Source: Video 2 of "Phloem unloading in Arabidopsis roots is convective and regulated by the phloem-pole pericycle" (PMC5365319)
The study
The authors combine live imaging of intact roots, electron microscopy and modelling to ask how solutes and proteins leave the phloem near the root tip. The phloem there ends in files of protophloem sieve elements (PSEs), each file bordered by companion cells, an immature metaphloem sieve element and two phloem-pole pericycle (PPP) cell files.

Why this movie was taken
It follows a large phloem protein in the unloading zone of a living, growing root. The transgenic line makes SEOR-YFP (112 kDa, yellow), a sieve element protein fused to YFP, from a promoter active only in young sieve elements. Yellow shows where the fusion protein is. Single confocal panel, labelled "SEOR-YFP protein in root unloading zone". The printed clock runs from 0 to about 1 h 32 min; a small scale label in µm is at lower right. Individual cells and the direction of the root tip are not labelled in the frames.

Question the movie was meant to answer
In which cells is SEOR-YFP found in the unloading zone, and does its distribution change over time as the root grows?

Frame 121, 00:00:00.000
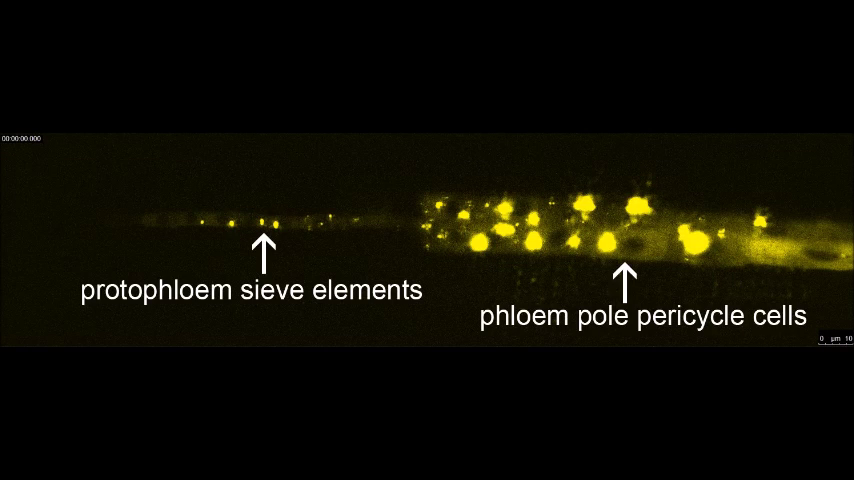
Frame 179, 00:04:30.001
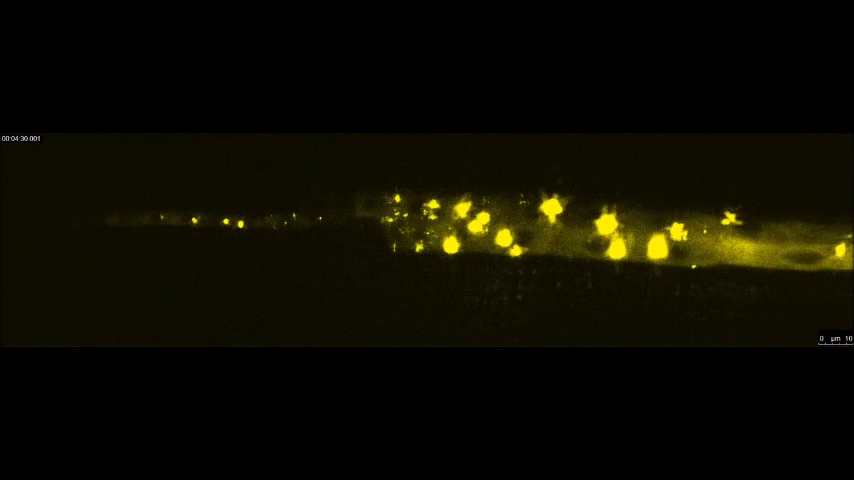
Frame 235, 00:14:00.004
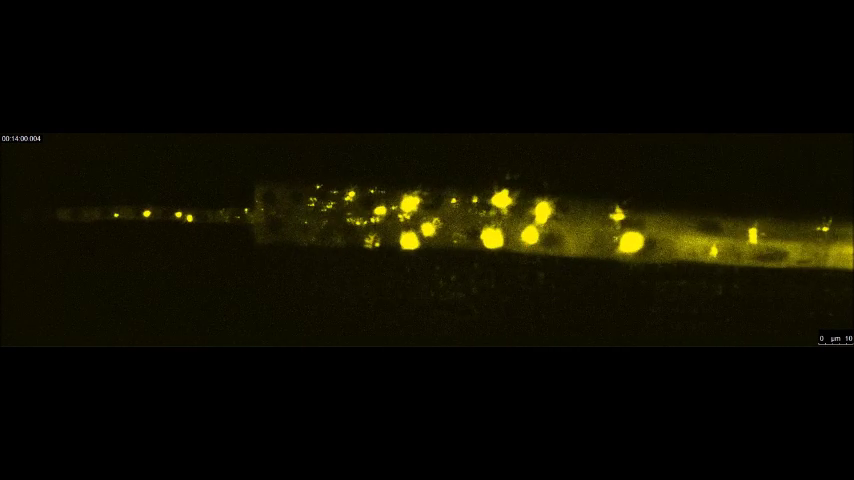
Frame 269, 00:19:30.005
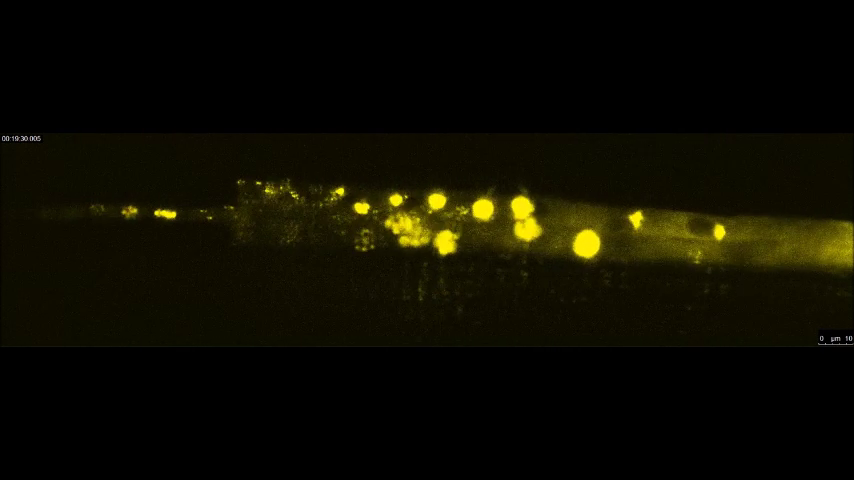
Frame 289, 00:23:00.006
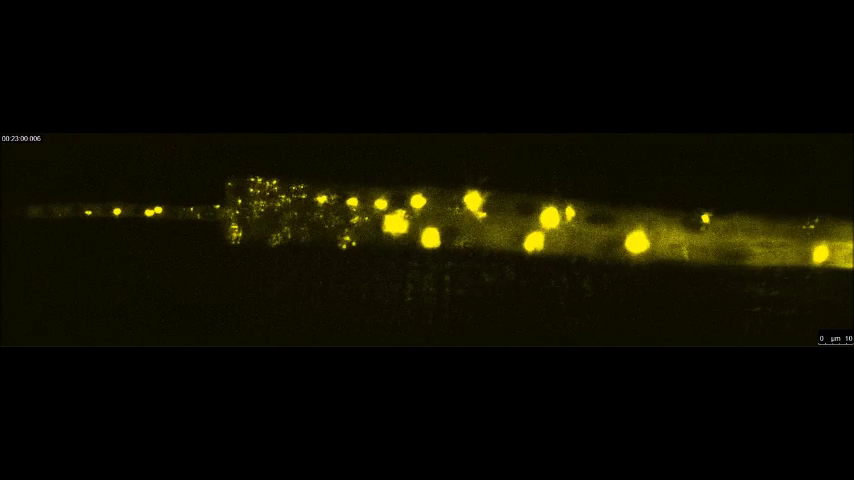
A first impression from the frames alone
Local loss of diffuse protein from the PSE as the neighbouring PPP cell gains it, while PSE bodies stay. Seen: the faint diffuse PSE signal nearest the PPP edge drops strongly by 4:30 while the adjoining PPP cell fills, and stretches farther tipward hold theirs. The compact PSE bodies remain. Inference: a soluble pool is emptied sideways while assembled protein is retained, so assembly state may decide what is unloaded. This is the nearest thing in the movie to a donor-recipient pair.

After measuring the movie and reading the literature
Sieve cells abruptly lose diffuse protein near unloading
In one event in one growing root, the last stretch of young sugar-conducting cells before the unloading zone lost most of its diffuse fluorescent protein within about two and a half minutes while one neighbouring cell gained some, but the movie does not show where the lost protein went.

Where the protein went cannot be tested here: there is no pore or nuclear marker, no z-stack, and the PSE rootward of the edge is hidden. What follows is 1 event in 1 root.

Young protophloem sieve elements (PSEs) make SEOR-YFP before they join the conducting file. The first reader saw the PSE next to the fluorescent pericycle (PPP) lose diffuse signal as PPP gained it, with compact bodies staying.

The loss is real. With growth removed, the stretch at 362-385 fell from 16.7 to 3.5 between about 2:00 and 4:30, its ratio to distal PSE from 1.03 to 0.25. Focus drifts in this movie, so I asked whether the signal came back when focus did. Tipward PSE returned fully (17.2, 12.3, then 20.1); this stretch did not (14.2, 1.6, then -0.5). The part just tipward, 340-352, partly recovered, so its loss may be focus.

The gain is real in one PPP cell. It jumped at two scans in which the PSE fell (frames 167 and 179), but also at frame 191, when the PSE barely changed. Single-plane sums are similar, about 7,500 lost and 6,100 gained. Yet the cell touches only the rootward end of the drained stretch; PPP beside the rest stayed dim until 8:30-11:30, then the band gained about 78,000, partly through better focus. PSE loss alone did not supply that.

'Bodies stay' rests on one body, at the tipward end (126 to 113-132). Two others just tipward dimmed and later recovered.

I favour a cell joining the conducting tube, its soluble protein diluted along the tube and partly unloaded. The paper says SEOR-YFP enters the stream when pores open; Video 1 and Fig 1C-E show esculin entering as the nucleus degrades. Video 4 has a dim stretch in the same position, later flooded from the shoot side before PPP cells fill, but its draining was not filmed and it was not falling. Direct sideways transfer remains possible and may act together with this; proteolysis or quenching is not excluded.

The nearest paper is the source: it reports PPP filling, batch unloading and aggregates left in PSEs, and Fig 4F shows the dark gap. Left as new is the measured, timed donor loss, once. Reviews describe enucleation with cytosol dilution and immediate entry into the unloading zone. A z-stack with an ER or nuclear marker and photoactivatable SEOR in one PSE would decide: label first rootward in the tube supports my reading, label first in the touching PPP supports the reader's.

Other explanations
1. Transfer from the touching PSE straight sideways into PPP (reader's idea), about 0.25. For: same-scan jumps at frames 167 and 179; loss about 7,500 and gain about 6,100. Against: 1 of the several PPP cells beside the stretch gained; those beside 340-385 stayed dim for minutes; frame 191 jump without donor loss; later fill about ten times the PSE loss needs another supply or reflects focus. It is compatible with pore opening, so the two may act together.
2. Focus drift or tilt as the whole effect, about 0.05. For: global dips occur (frames 319-349, near and far PSE fall alike); bodies at 309 and 330 dimmed then recovered, so focus did affect PSE near the edge; distal diffuse signal slipped about 15%. Against: after refocus the tipward PSE returned above its starting value while 362-385 stayed at -0.5. Focus may explain much of 340-352.
3. Proteolysis or YFP quenching during PSE self-digestion, about 0.12. For: cell clearing happens at this stage. Against: same-scan PPP gain, but not excluded.
4. Bleaching, under 0.02: distal PSE was bright again at 239-251.
5. Soluble protein condensing into bodies, under 0.02: no body appeared in 362-405 before PPP covered it, and the body at 355 did not grow.

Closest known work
PMC5365319 (source, opened) is nearest: PPP filling, batch unloading, entry into the stream at pore opening, aggregates left in PSEs. What is left as new: the measured donor-side loss and its timing, in one event.
PMC10489895 (review, opened): enucleation about 10 min, cytosol dilution; no SEOR or PPP tracking.
PMC5762813 (review, opened): after losing the nucleus protophloem elements immediately join the unloading zone; no SEOR partition.
PMC5909683 (opened): SEOR bodies, solid ones retained in mature sieve elements; poplar, no unloading.
PMC3700381, PMC5853782, PMC8879574: search openings only, not opened; related topics.

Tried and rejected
Frozen, labelled start excluded. PPP glow: off-axis haze subtracted. Focus as sole cause: rejected for 362-385 by the refocus test, not for 340-352. A neat two-step order, rootward cell first and 340-362 mainly at 4:30, which I had read from raw traces: dropped, because 340-352 already falls at 2:30-3:00. Later events: dips at frames 325-367 and 493-511 hit near and far windows alike, so not counted. Video 4 draining: dim stretch 19-23 against 54-59 distal over frames 18-23, not falling. Video 3 viewed: GFP fills PSE and PPP from the phloem; it has no young-PSE donor stage to test. Full mass balance: not possible from one plane with saturated bodies.

